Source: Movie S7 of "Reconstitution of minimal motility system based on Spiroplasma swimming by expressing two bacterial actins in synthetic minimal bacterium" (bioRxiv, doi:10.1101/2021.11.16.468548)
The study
The authors put genes from the helical swimming bacterium Spiroplasma eriocheiris into JCVI-syn3.0B (syn3B), a synthetic near-minimal bacterium that is normally roughly spherical and non-motile. The genes encode the cytoskeletal protein fibril and five relatives of the bacterial actin MreB (SMreB1 to 5). They examine what different sets of these proteins do to cell shape and behaviour.

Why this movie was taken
It belongs to the tests of SMreB pairs. The syn3B cells express SMreB4 and SMreB5, with the fluorescent protein mCherry inserted within SMreB5 after tyrosine 218. Left panel: phase contrast, showing the cell outline. Right panel: mCherry fluorescence in greyscale, reporting SMreB5. The printed clock runs from 0.0 to 9.8 s over 295 frames, about 0.03 s apart. No scale bar is visible. It is not stated whether the two panels were recorded simultaneously.

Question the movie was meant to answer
Where in the cell is SMreB5, and what are the shape and behaviour of cells carrying the tagged protein?

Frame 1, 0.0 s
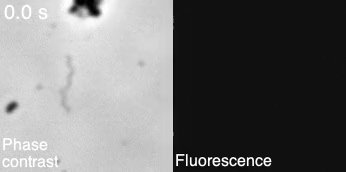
The syn3B cell has only a membrane around its cytoplasm and no peptidoglycan wall, so a stiff internal polymer can reshape it directly. Normally it has little cytoskeleton to do this and stays roughly spherical. Here it has been given two Spiroplasma bacterial actins, SMreB4 and SMreB5, without fibril. MreB-family proteins generally bind ATP, polymerise into paired filaments and often attach to membrane. In Spiroplasma, an internal ribbon thought to contain SMreBs and fibril follows the helical cell, and switches in its handedness are thought to drive swimming. The experiment asks whether tagged SMreB5 lies along the cell it reshapes, and whether that cell keeps a fixed form or moves.

At the start, one cell is already drawn out into a long, thin thread with several fairly regular bends, far from the syn3B sphere. This fits an internal scaffold imposing curvature, probably a helix, though a single projection cannot separate a helix from a flat wave or give its handedness. The compact oval body nearby and the dense clump may be unreshaped or aggregated cells, or debris. No mCherry signal is detectable yet, even over the thread, so SMreB5 cannot be placed; excitation may simply be off. Movement cannot be judged from one frame.

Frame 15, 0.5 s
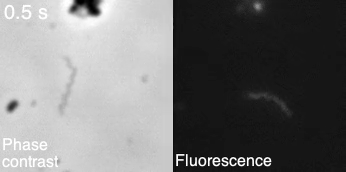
Over this half second the cell flexes strongly while keeping its fine, regular bends. Its lower end folds to nearly a right angle by about 0.2 s, stays folded until 0.3 s and straightens by 0.4 s; the opposite end is then bent at 0.5 s. A scaffold that holds local curvature yet yields at kinks would behave this way. SMreB-driven switching could produce the kinks. The oval body rocks and a small particle drifts, so Brownian forces act on everything here, but they probably do not fold the thread alone: in a companion recording a free helical syn3B cell carrying SMreB4 and SMreB1 drifts and tilts without ever folding. The cell makes no clear net progress, so swimming is not shown.

SMreB5-mCherry now appears along essentially a whole wavy thread, suggesting cell-long distribution. Its sudden onset probably reflects illumination rather than assembly, and a thread this thin cannot distinguish filament, membrane and cytoplasm. The fluorescent thread's different orientation suggests the panels are not simultaneous, so their bends cannot be matched. The clump also has signal, so it probably includes SMreB5-containing cells; the oval body shows little.

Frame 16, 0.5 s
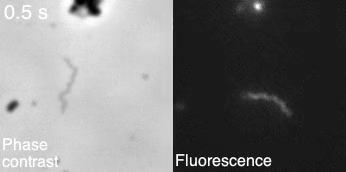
Within less than a tenth of a second, the cell keeps its sharp upper kink and gains a second near its lower end, which now steps sideways before continuing. The stretch between stays fairly straight with its fine ripple. The cell therefore seems to bend at a few discrete places instead of softening along its whole length. SMreB filaments changing curvature or handedness could do this, but so could thermal bending of a thin, wall-less cell, or rotation of a helix in and out of focus. Two moments cannot separate these.

SMreB5-mCherry becomes brighter along the whole fluorescent thread, and its signal follows the fine bends more clearly, strengthening the case for cell-long distribution. The clump and background brighten too, so the rise probably comes from illumination or detection, not new SMreB5 assembly. One end stays dimmer, perhaps because it is out of focus or contains less SMreB5.

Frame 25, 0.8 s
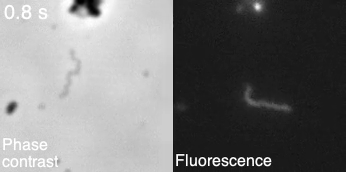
The SMreB5-carrying cell bends abruptly near one end and keeps its tagged protein continuous through the bend. It holds a gentle wavy arch until about 0.7 s, then within roughly a tenth of a second the dimmer end draws in and hooks sideways, and the rest passes through an S-shape into a nearly straight arm. SMreB5-mCherry follows the whole L-shaped cell, so it bends with the cell without a visible gap at the kink. The fine ripple fades here, probably from motion blur or defocus rather than loss of the scaffold.

The phase-contrast cell loses its lower kink while its upper end straightens, refolds and partly reopens. It also shifts about a fifth of its length toward the clump; neighbouring particles do not share this direction. This hints at active movement but is too brief to establish swimming. In Spiroplasma, kinks can mark handedness junctions; SMreB filaments may switch here, but handedness is unresolved and thermal bending remains possible.

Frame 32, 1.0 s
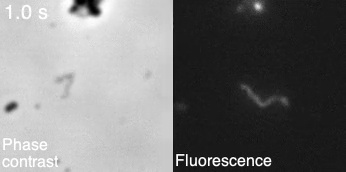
The cell keeps refolding rather than holding one form, and each refolding takes only a few hundredths of a second. The fluorescent cell's sharp corner near one end gives way to a zigzag, opens to a shallow arc at about 0.9 s, then a new bend sharpens near mid-cell while the far end hooks over. A kink travelling along the body, as in swimming Spiroplasma, would shift the corner this way, but the near-straight interval makes loss and re-formation equally plausible. SMreB5-mCherry stays continuous throughout, so the protein remains spread along the cell as it bends.

The phase-contrast cell folds its upper part sideways, probably doubling it over where it looks darker, and ends as a compact "7" about half its former extent. Its lower end hardly moves and its bulk draws back from the clump, weakening the earlier hint of directed movement. SMreB switching could drive these folds, but the oval body also turns, so thermal or fluid forces still contribute to motion here.

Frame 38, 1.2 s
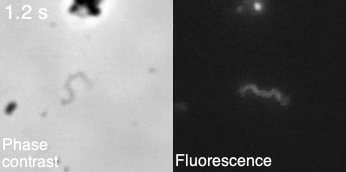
The cell's folding is reversible: within about 0.2 s, the phase-contrast cell goes from its compact "7" through a branched-looking, overlapping form to an open, S-like thread. This supports the earlier reading that it had doubled over rather than shortened. Its fine bends reappear as it opens, so the curvature-holding structure, presumably SMreB4/5 filaments under the membrane, apparently survives tight folding.

In the fluorescent cell, the mid-cell corner rounds into a shallow arc, and a corner then appears closer to one end by about 1.1 s. That end turns over, and finally the opposite end hooks too. The shift resembles a travelling kink, but the intervening arc still allows separate bends. SMreB5-mCherry remains continuous, so bending involves no visible break in or large-scale redistribution of the protein.

The fluorescent cell's overall position barely changes, so these bends produce no clear propulsion. SMreB switching could power them, but the oval body and nearby particles also move, leaving thermal or fluid forcing open.

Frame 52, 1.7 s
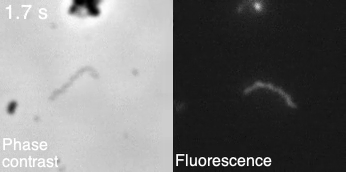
The cell now relaxes from its tight folds into a more extended form and largely holds it. By about 1.4 s the phase-contrast cell has opened into a long arm with one bend near its upper end, and that bend stays put before tightening into a hook at 1.7 s. The fine, evenly spaced ripple runs along the opened arm, so small-scale curvature seems independent of the larger folds, as expected if SMreB4/5 filaments set a local helical shape while the body flexes around it.

The fluorescent cell loses its hooks and nearly straightens by 1.3 s, then arches within about 0.2 s. Its corner then remains roughly a quarter of the way from one end, so no travelling kink is seen here. SMreB5-mCherry stays continuous, showing that the slower phase needs no visible redistribution.

Neither cell clearly advances. During the pause the phase-contrast cell's local bend angles vary by only about 6°, although the nearby oval body still rocks through some 40°. Brownian forces therefore bend this thread only slightly, and the pause more probably reflects less SMreB switching than a lull in thermal forces.

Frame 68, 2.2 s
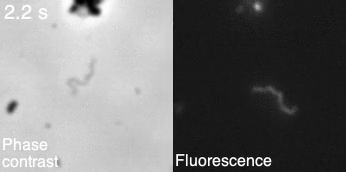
The cell leaves its brief pause and folds again. In fluorescence it holds a smooth arch until about 2.0 s, except that one tip flicks one way and then the other. Within roughly 0.1 s a sharp corner then forms somewhat above mid-cell; by 2.2 s it has shifted just past the middle, the far end has hooked, and the cell is an S. A hold followed by a sudden local kink that then moves would suit SMreB filaments switching together over a short stretch. The oval body also turns by 2.0 s, but it did so during the pause too, so Brownian forcing alone explains the folding poorly.

The phase-contrast cell first unfolds its hook, showing the ripple along almost its whole length at 1.8 s. It then steps sideways near the middle, straightens into a coarser zigzag, and draws its lower end in as an S. The coarser bends could be changed helical pitch or larger folds added to the ripple.

SMreB5-mCherry dims briefly beyond the bend but is continuous again at 2.2 s, so defocus or blur is likelier than filament breakage. Neither cell makes clear headway.

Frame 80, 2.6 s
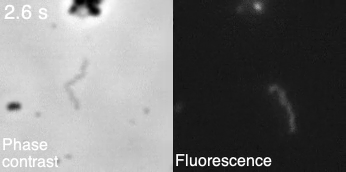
The cell can curl one end almost into a closed ring and release it within about 0.2 s, so its scaffold can be bent far and recover without losing the thread form. In fluorescence, the hooked end tightens at 2.3 s, closes into a small loop at 2.4 s, and opens into a nearly straight arm by 2.5 s while the opposite end hooks. SMreB5-mCherry can be followed around the loop and along the reopened arm, so the curl needs no lasting break or loss of the protein. SMreB filaments bending the same way over a stretch could form the loop; a coiled end tipped toward the viewer could look similar.

The phase-contrast cell unfolds its S, hooks and reopens its upper end, then sharpens a corner somewhat below mid-cell. Its lower arm regains the fine ripple at 2.4 s, favouring larger folds over a lasting pitch change. The corner has hardly moved by the end of this interval, and neither cell shows sustained swimming.

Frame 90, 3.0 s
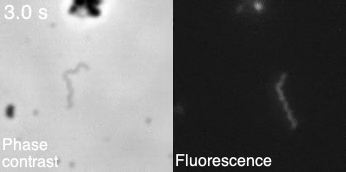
The cell's large bends move or reappear along it while its fine ripple persists. In fluorescence, the end hook opens and a mid-cell corner forms by 2.7 s. It smooths into an arc at 2.8 s, with a weak bend nearer the upper end, then returns at nearly the same place and with the same direction by 2.9 s, suggesting a preferred site. By 3.0 s the bend again lies much nearer the upper end, so it may have travelled there twice, or one bend faded as another formed. SMreB5-mCherry stays continuous along the whole cell.

The phase-contrast cell hooks its lower end at 2.7 to 2.8 s and releases it by 2.9 s. Meanwhile its corner, always bent the same way, creeps from about six tenths of the way along the cell at 2.6 s to half-way at 2.8 s and four tenths at 3.0 s, where it sharpens to nearly a right angle. This passage toward the upper end resembles a slowly travelling kink, as progressive SMreB switching could produce, though handedness is unresolved.

The oval body turns by about 80° with little drift, which probably reflects Brownian rotation; that shows passive forces are present, not that they bend the thread. Neither cell makes clear headway.

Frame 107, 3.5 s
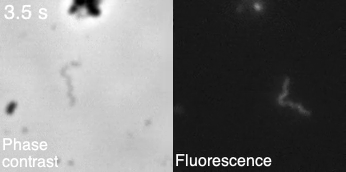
The cell again switches between a held shape and fast refolding, with a bend that moves to and fro along its body. In fluorescence it keeps a shallow bend near one end until 3.2 s, then the opposite quarter folds to nearly a right angle within about 0.1 s. By 3.3 s there are two opposed bends either side of the middle. The main corner then lies just beyond mid-cell at 3.4 s and steps back through it to form a V at 3.5 s. SMreB filaments switching progressively along the cell could move the corner this way, but one bend opening as another forms is not excluded. SMreB5-mCherry dims at the corner around 3.3 to 3.4 s and is continuous again at 3.5 s, so lasting filament breakage is unlikely.

The phase-contrast cell unfolds by 3.2 s, bends somewhat below mid-cell, then refolds its upper arm almost as at 3.0 s. This return suggests a preferred place for bending. The oval body tilts and a particle drifts, and neither cell makes clear headway.

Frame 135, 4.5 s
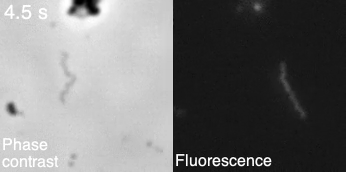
The cell first carries a bend off toward one end and then relaxes its tight folds. In fluorescence, the V's corner passes from about four tenths of the way along at 3.6 s to a hook at the upper end by 3.7 s, completing a shift that began beyond mid-cell, as a travelling kink would. The hook opens to a shallow bend about a quarter of the way along, which holds until 4.1 s. That bend is lost as the cell straightens and briefly arches the other way at 4.3 to 4.4 s, and is back near the same place at 4.5 s, favouring a preferred site there.

The phase-contrast cell's upper arm unfolds and by 3.7 s bends to the opposite side, holding until about 4.2 s while the oval body rocks through about 50°; Brownian forces thus hardly bend the thread. Its lower end then curls into a small ring at 4.3 s, the upper arm swings back, and a mid-cell corner forms by 4.5 s. SMreB filaments switching curvature, or the whole cell rolling about its axis, could reverse the upper bend.

SMreB5-mCherry thins near the lower end at 4.2 s and is continuous again afterwards, while that end looks briefly blob-like at 4.3 s, probably curled or tipped. Thread and clump dim together, as photobleaching predicts. Neither cell makes clear headway.

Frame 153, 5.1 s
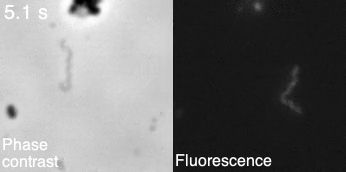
The cell again forms a bend that seems to move along it, but this one turns back before reaching the end. In fluorescence it is almost straight at 4.6 s; a corner appears in the lower third by 4.7 s and lies near mid-cell a tenth of a second later. It holds as a right-angled V, rounds into an arc at 5.0 s, then re-forms somewhat closer to the lower end. SMreB filaments could switch progressively along the cell and then switch back, although a bend wandering around a weak joint would look similar. SMreB5-mCherry remains continuous, though faint.

The phase-contrast cell folds into a zigzag at 4.6 to 4.7 s and reopens by 4.9 s. A bend of one sense then steps from mid-cell at 4.8 s to the lower third at 4.9 s and ends as a hook at the lower tip by 5.0 s. The whole body shifts about a quarter of its length toward the clump, yet a free particle moves at least as far and others go elsewhere, so Brownian motion could explain this.

The oval body briefly looks as if it has a thin extension at 4.5 s, but this is a separate small particle that had drifted up to it, and it is no longer distinct by 4.7 s.

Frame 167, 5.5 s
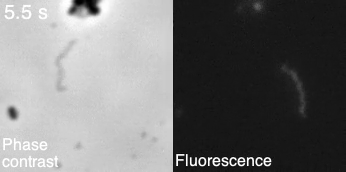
The fluorescent cell now carries a bend off toward its lower end, another good match to a travelling kink. The corner at 5.1 s rounds into an arc, sits as a short foot near the lower end by 5.2 to 5.3 s, and has largely opened by 5.4 s. Meanwhile the upper quarter bends, and by 5.5 s the whole cell arches the opposite way. In Spiroplasma, kinks run along the body as helix handedness switches; SMreB4/5 filaments switching progressively might do something similar, but the intervening arc and lack of visible handedness leave separate bends or rolling possible. SMreB5-mCherry stays continuous as curvature reverses, so this needs no visible redistribution.

The phase-contrast cell unfolds its lower hook and by 5.3 s turns that tip to the other side. Its upper arm hooks briefly, straightens and folds, with the bend lying closer to mid-cell at 5.5 s. The oval body turns only slightly, although the threads refold strongly, so the folding does not simply follow the passive forces on neighbouring objects. Neither cell makes clear headway.

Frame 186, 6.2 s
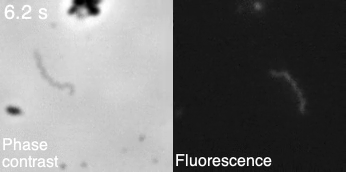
The two cells now differ: the phase-contrast cell folds and reopens quickly, while the fluorescent cell mostly keeps one arch. By 5.7 s the phase-contrast cell has bent in opposite directions at two places to form a compact Z. It becomes a C with its upper end turned over by 5.9 s, then within about 0.1 s opens into a long arm with only a lower foot. The fine ripple shows along the opened arm, so the curved scaffold again outlasts the folding. Paired opposite bends could mark the two ends of a short stretch where SMreB filaments switched; buckling of a compliant thread could also produce them.

The fluorescent cell's bend sharpens in its upper quarter at 5.7 to 5.8 s, softens by 6.0 s and returns nearby, favouring a preferred site over a travelling kink. SMreB5-mCherry stays continuous through this.

The oval body turns by at least 60°, so Brownian forces act throughout, yet the fluorescent cell holds its arch, so these forces alone need not fold a thread. The phase-contrast cell ends slightly displaced away from the clump, opposite to its earlier shift, which argues against sustained swimming.

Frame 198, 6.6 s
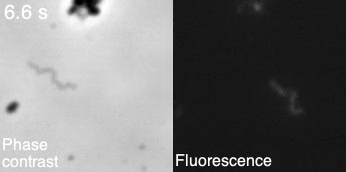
The phase-contrast cell swaps its long arch for a coarse zigzag and then holds it. Its lower foot opens almost at once and its upper tip briefly hooks. By about 6.4 s the upper arm swings outward as a sideways step forms mid-cell, and a few hundredths of a second later another bend appears in that arm. The bends thus appear in order toward the upper end, as if SMreB4/5 filaments changed curvature progressively, but two steps are too few to show propagation. The zigzag barely changes until 6.6 s while the nearby oval body keeps turning, so this shape is probably held by the scaffold. Whether it is a coarser helical pitch or folds added to the fine ripple remains unclear.

The fluorescent cell bends in its lower third at 6.3 s, passes through an arch, and within about 0.1 s has the corner, in the same sense, in its upper quarter instead. It nearly straightens at 6.5 s, then collapses into a zigzag in a few hundredths of a second. The shift of the corner resembles an upward-travelling kink, with the arch between leaving two separate bends possible. SMreB5-mCherry now has a faint gap mid-cell; defocus at the step is likelier than breakage, but only later continuity can tell. Neither cell advances.

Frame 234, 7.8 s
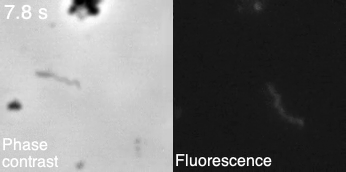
The mid-cell gap in SMreB5-mCherry closes within about 0.1 s and the signal then stays continuous along the cell, so blur or defocus at the step explains it better than filament breakage. That cell exchanges its zigzag for a corner near its lower end, then a smooth arch. Its upper end bends over from 7.1 s, partly opens, and curls into a tight hook at 7.5 to 7.6 s. This bend then leaves the end: by 7.7 s the same-sense corner lies about four tenths of the way along the cell, as a kink starting at one end would, before rounding into an arc at 7.8 s.

The phase-contrast cell gives up its zigzag by 6.7 s, so the scaffold held that form only briefly. Its lower end hooks downward at about 7.0 s and reopens by 7.2 s. A sharp corner then moves from the lower third at 7.3 s to above mid-cell at 7.5 s as the cell crumples into an S. By 7.8 s its upper part is abruptly shorter, thicker and darker, probably doubled back on itself, while the lower arm keeps its fine ripple. SMreB4/5 filaments probably maintain this local curvature, and their switching may make the folds.

The oval body turns and shows an irregular outline, consistent with Brownian tumbling or a small particle touching it. Neither cell makes clear headway.

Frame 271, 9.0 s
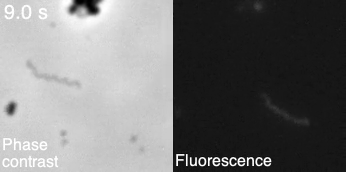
The fluorescent cell now carries a bend over its lower half to the end and then bends back upward. Its corner lies about six tenths of the way along at 7.8 s, seven tenths at 7.9 s and at a lower foot by 8.0 s, always in the same sense, at roughly one and a half cell lengths per second. This fairly steady advance is what SMreB4/5 filaments switching progressively would give; random folding would rarely be so ordered. The cell then holds a C-shaped arc until 8.3 s, forms a corner above mid-cell at 8.4 s, and has it in the upper quarter from 8.5 s. That return is less continuous, so separate bends are possible. SMreB5-mCherry stays continuous and dim, probably photobleached.

The phase-contrast cell stays doubled back until 8.3 s, holding its outline while the oval body rocks, then unfolds by 8.4 s into a coarse zigzag, confirming the overlap read at 7.8 s. Its lower arm curls into a tight crook at 8.5 s and reopens. The main bend lies just below mid-cell at 8.4 s, somewhat above it at 8.6 s, and in the upper quarter by 8.8 s, where it holds while the fine ripple lines the straightened arm. Its lower end barely moves once unfolding begins, so it may be loosely stuck to the glass, making lack of headway weaker evidence against propulsion here. A small separate particle hovers beside the tumbling oval body at 8.1 to 8.3 s.

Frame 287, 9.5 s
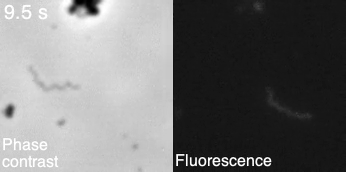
The cell continues to bend at shifting places, but without the ordered passage along the body seen just before. The phase-contrast cell's upper bend softens, and steps appear near mid-cell at 9.1 s, toward the lower end at 9.2 s and above mid-cell at 9.3 s. A notch at about 9.4 s then flattens and gives way to a corner near mid-cell by 9.5 s. Local SMreB4/5 switching could cause these scattered bends, with some thermal flexing added. Repeated waves still line its lower arm, as if the scaffold keeps its curvature.

The fluorescent cell keeps its bend in the upper quarter almost throughout, weakening and sharpening in place, while its lower end turns up and briefly makes a second corner late at 9.4 s. A bend that stays at one site while another comes and goes fits a preferred site better than a travelling kink. SMreB5-mCherry, though faint, stays traceable throughout.

The phase-contrast cell's lower end still hardly moves, keeping loose attachment possible. A small two-part particle tumbles and drifts nearby, showing that passive motion is strong. Neither cell makes clear headway.

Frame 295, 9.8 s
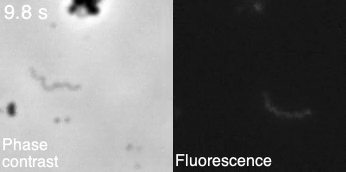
The phase-contrast cell is still reshaping as the movie ends, and now its local waves change along with the larger bend. Its corner softens by 9.6 s as the lower arm's fine waves give way to one broader arch. A sharp step then forms above mid-cell by 9.7 s and stays there, while the arch flattens again by 9.8 s. The earlier idea that fine curvature is independent of folding now looks too strict. SMreB4/5 filaments may have changed pitch in that arm, but rolling or thermal flexing could look the same.

In the fluorescent cell, the upper corner opens into a shallow bowl as the lower end turns up. SMreB5-mCherry, though dim, remains traceable end to end, supporting cell-long distribution without resolving filaments from membrane.

The oval body and paired particles also turn, and the phase-contrast cell's lower end hardly shifts. The movie therefore shows persistent wavy form and rapid reshaping without clear swimming, and cannot by itself prove that SMreBs power the motion.

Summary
The wall-less syn3B cell is held as a long, finely waved thread, presumably because SMreB4/5 filaments impose curvature on its membrane. This form is present from 0.0 s, so the movie does not show how it arose. The cell then alternates between held shapes (1.4 to 1.7 s, 3.7 to 4.2 s) and reshaping within about 0.1 s. It doubles over at 1.0 s and reopens by 1.2 s, curls one end into a ring at 2.4 s, holds a V at 4.9 s, doubles back again from 7.8 to 8.3 s, and is still bending at 9.8 s. Its fine waves usually survive these folds, but flatten in one arm near the end.

SMreB5-mCherry appears by 0.5 s, when illumination probably begins, and follows the whole thread. Thread and clump then dim together, as photobleaching predicts. The clump and the faint oval-body signal occupy matching places in both panels, and the threads have similar lengths, so both panels probably show one field, and perhaps one cell, at different times.

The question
The movie answers most of this. Location at cell scale is clear: SMreB5 extends essentially end to end, including through bends (1.2, 3.5 and 6.2 s), and remains traceable at 9.8 s. The thread is too thin to separate filament, membrane and cytoplasm. Later work on labelled SMreB4/5 cells found that most SMreB5 stays in place along the cell during movement (PMC13310577), which fits the absence of visible redistribution here.

Shape is also clear: the cell is elongated and wavy, probably helical, unlike the usual syn3B sphere. Handedness is unresolved.

Behaviour is partly answered. Cells flex and refold quickly but show no sustained swimming, and the phase-contrast cell's lower end may be stuck late on. Thermal bending alone is unlikely. A free helical cell with SMreB4 and SMreB1 in a companion movie never bends sharply, and during holds this cell's bend angles vary by only about 5 to 7° while the oval body rocks through 40° or more. Other work found that SMreB4/5 cells swim (PMC13310574), that the tagged protein keeps motility, and that the MreB inhibitor A22 stalls movement (PMC13310577). The movie alone does not show what powers the bends.

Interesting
Some bends pass along the cell. In the best case a hook at the upper end (7.6 s) becomes a corner above mid-cell (7.7 s), below it (7.8 s) and a lower foot (8.0 s), at about one and a half cell lengths per second. Others go toward either end (upper, 3.4 to 3.7 s; lower, 4.9 to 5.3 s). SMreB4/5 may thus support kinks without fibril, but starting irregularly and running both ways, which could cancel propulsion. In Mycoplasma capricolum with Spiroplasma MreBs and fibril, irregular kinks also travelled without efficient swimming (PMC9663586). Confidence is moderate. Fast three-dimensional imaging could follow handedness, and ATPase-dead SMreBs should abolish directional bends.

Bends also return at favoured places, as at 2.7 and 2.9 s, while fine waves mostly persist. The scaffold may contain gaps or weak joints. Confidence is low to moderate. Mapping curvature along many cells, then imaging their filaments by cryo-electron tomography, would test this.

The oval body stays compact, with faint signal at its position (1.2 and 3.5 s), and resembles unreshaped syn3B cells in companion movies. Too little SMreB5 might leave it unreshaped; in other work, raising SMreB4 and SMreB5 levels increased the share of moving cells from 17.5% to 50.4% (PMC13310577). Confidence is low, because debris with autofluorescence remains possible. A membrane or DNA stain would identify it.

